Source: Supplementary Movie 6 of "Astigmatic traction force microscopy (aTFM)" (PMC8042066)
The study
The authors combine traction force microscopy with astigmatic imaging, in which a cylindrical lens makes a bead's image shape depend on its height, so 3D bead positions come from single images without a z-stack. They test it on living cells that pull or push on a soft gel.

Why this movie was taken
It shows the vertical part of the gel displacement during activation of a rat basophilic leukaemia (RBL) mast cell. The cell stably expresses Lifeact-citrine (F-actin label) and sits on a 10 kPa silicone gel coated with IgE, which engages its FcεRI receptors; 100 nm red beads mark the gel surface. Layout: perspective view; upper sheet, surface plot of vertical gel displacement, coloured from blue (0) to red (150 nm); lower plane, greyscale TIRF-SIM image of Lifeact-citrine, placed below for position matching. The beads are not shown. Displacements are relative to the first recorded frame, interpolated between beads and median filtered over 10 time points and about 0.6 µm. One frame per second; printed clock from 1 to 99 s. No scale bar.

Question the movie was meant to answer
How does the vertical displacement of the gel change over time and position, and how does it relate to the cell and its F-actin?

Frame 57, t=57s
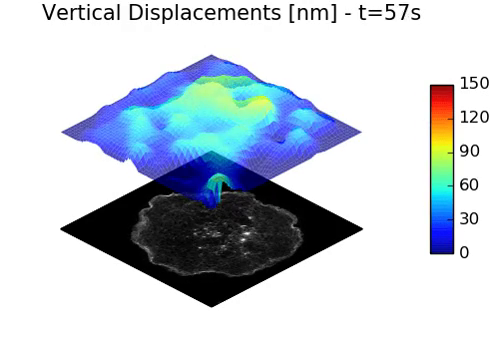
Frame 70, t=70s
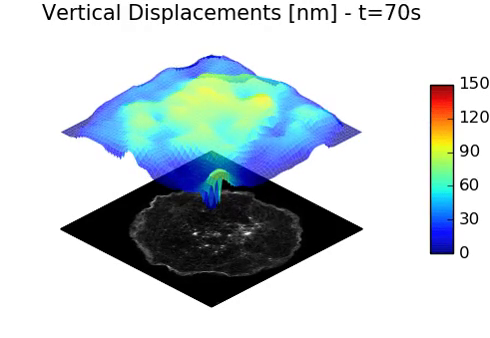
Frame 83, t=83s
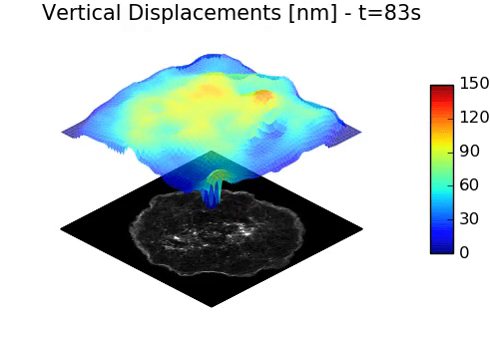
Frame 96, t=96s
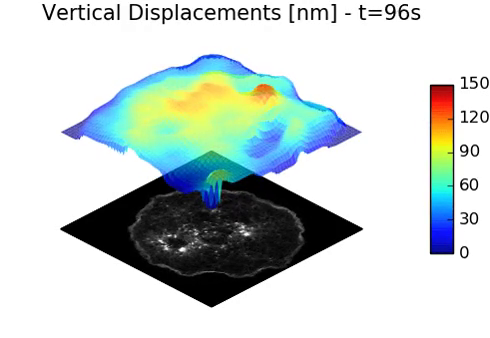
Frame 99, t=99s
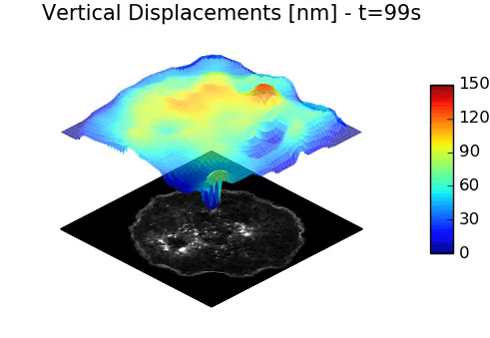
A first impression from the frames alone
A dark spot precedes a ring of F-actin foci, which fills in and then reopens wider. Seen: a small actin-poor patch appears first, thin arcs outline it by about 74-76 s, streaks partly cover it by 82-83 s, and a larger dark-centred ring of bright foci stands by 90-99 s. The hole comes before the bright border. Established: in RBL cells, cortical openings with Arp2/3-rich borders are described before granule release (PMC6405992), and podosome rosettes also have dark centres. Inference: this could be a secretory opening, a coat around a fused granule or large endocytic structure, a podosome-like rosette, or a site where membrane lifts out of the TIRF field.

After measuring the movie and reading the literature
Dark actin patch narrows, then star-ringed
In the one mast cell filmed, a dim patch of the actin layer facing the gel became nearly empty, was narrowed to a slit by a smooth actin band within about 8 seconds, and then stood as a dim centre inside a larger ring of bright actin dots.

What cannot be tested comes first. This is one event in one cell, with an actin label only. There is no membrane, granule, Arp2/3 or adhesion marker, so the cause of the dark patch is open.

When a mast cell meets an IgE-coated surface it spreads and rearranges the thin actin layer beneath its membrane. In this cell one patch of that layer, opposite the first bright actin cluster, goes through a short sequence. I measured it in Movie 5, a face-on view of the same cell, after removing the colour overlay, and in Movie 6's plain grey image after correcting its perspective.

Both show a patch already dimmer than its surroundings, which becomes nearly empty at about 69-73 s. Movie 5 suggests a first drop at 50-55 s, but it partly rebounds at 68 s and Movie 6 does not show the drop, so I do not rely on it. A thin line appears at 69-72 s and becomes a smooth C-shaped band by 73-75 s. The dim patch thus comes before the bright border, but near-emptying and the first border almost coincide. The band moves inward and average brightness returns to cortex level by 78-83 s. Closure is not complete: a dark slit remains between the arcs at 80 s in both movies. From about 80 s new foci light up outside the band, giving rim peaks 3.1 um apart at 84 s and 5.0 um at 99 s.

The final centre is about half as bright as cortex, brighter than the early patch, and stands out because its surroundings became several-fold brighter. It widened from its narrowest state, but not beyond the original patch, and SIM processing may deepen it.

The likeliest explanation is local actin clearing, edge regrowth and gathering of actin patterns. An earlier paper on this cell line reported abrupt cortical openings followed by an exocytosis marker, and reassembly waves lined by bright patterns. Its openings stayed open. Here a smooth band narrows the patch at 65-130 nm/s, nearer the speed of cell spreading than of those waves, so a lifted membrane re-spreading is a serious rival. Stress and height maps are too coarse to decide.

The source paper shows the finished ring in Fig. 3a and the sequence compressed into colour in Fig. 3b, and mentions only more bright actin patterns. What is left as new is the order of narrowing and then wider encirclement, in a single event; the earlier paper's movies, not viewed, may contain it. A membrane dye with a granule-fusion reporter at 1 Hz, in several cells, would settle it.

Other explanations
1. Membrane lift-off or a gap in contact, re-spread by an inward lamellipodium-like band (about 0.25). For: core reaches outside-cell level at 71 s (-1.2); smooth sharp band; speed near that of spreading. Against: only the related central clearing in PMC6405992, where membrane stayed. Normal stress at the site falls from +0.09 kPa (65 s) to +0.02 (99 s), from the 87th to the 32nd percentile of the cell; this does not discriminate, as beads are sparse (0.3/um2) and data are filtered over 10 s.
2. Actin coat on a fused granule or large endocytic cup (about 0.1). For: border around a dark centre, moving inward. Against: irregular micron-scale C shape, many-foci ring. No cargo marker.
3. Podosome-like or ventral rosette (about 0.07). For: outward-expanding ventral rosettes exist (PMC4370635). Against: here a dim patch and inward band come first. No adhesion marker.
4. SIM, compression or display artefact (about 0.03). Against: dim patch precedes bright neighbours, the arcs evolve coherently over many frames, and the overlay value at the site is nearly constant (38-42 nm, 60-99 s). Both movies share one SIM reconstruction, so their agreement excludes rendering errors only; SIM may deepen the late dark centre. Global dimming is present (Movie 6 control falls from 49.5 to 17-28, with a one-frame dip at 71 s), so ratios to control were used.

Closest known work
PMC6405992 (opened, passages) is nearest: same cell line, label and stimulus; ~1 um circular cortical opening followed by Annexin V gain; disassembly/reassembly waves with asters and vortices. Differs: that opening stayed stable. Left as new: in 1 event, a cleared patch narrowed by a smooth inward band within seconds, then ringed more widely by foci. Its movies and supplements were not viewed, so this could be shown there.
PMC8007931 (opened, passages): review repeating the stable opening.
PMC4448150 (opened, passages): T-cell synapse actin clears then recovers after secretion; minutes, synapse-wide.
PMC4370635 (opened, passages): self-expanding ventral rosettes in cancer cells; outward growth, no preceding narrowing hole in the passages read.
PMC8185649 (opened, passages): actin/WAVE sealing of transcellular holes in endothelium.
PMC10985548 (mast-cell actin waves), PMC4359923, PMC3388092 (actin coats): abstract openings only.

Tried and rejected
Withdrawn on re-check: a firm start of emptying at 55 s (Movie 5 only; Movie 6 disagrees, and Movie 5 rebounds at 68 s), complete closure (a slit remains), and a single speed of 0.13 um/s (peak gap gives half that per side). First Movie 6 registration was wrong (r=0.01) and its Movie 6 values were discarded; redone in a check. First sheet-colour reading and stress extraction failed and were redone. No local mechanical signature: the sheet near the site rises smoothly by roughly 5-20 nm between 70 and 85 s (perspective-limited). Other dark loci in the interior were not followed through time, so I cannot say how often dark patches do not become rings.

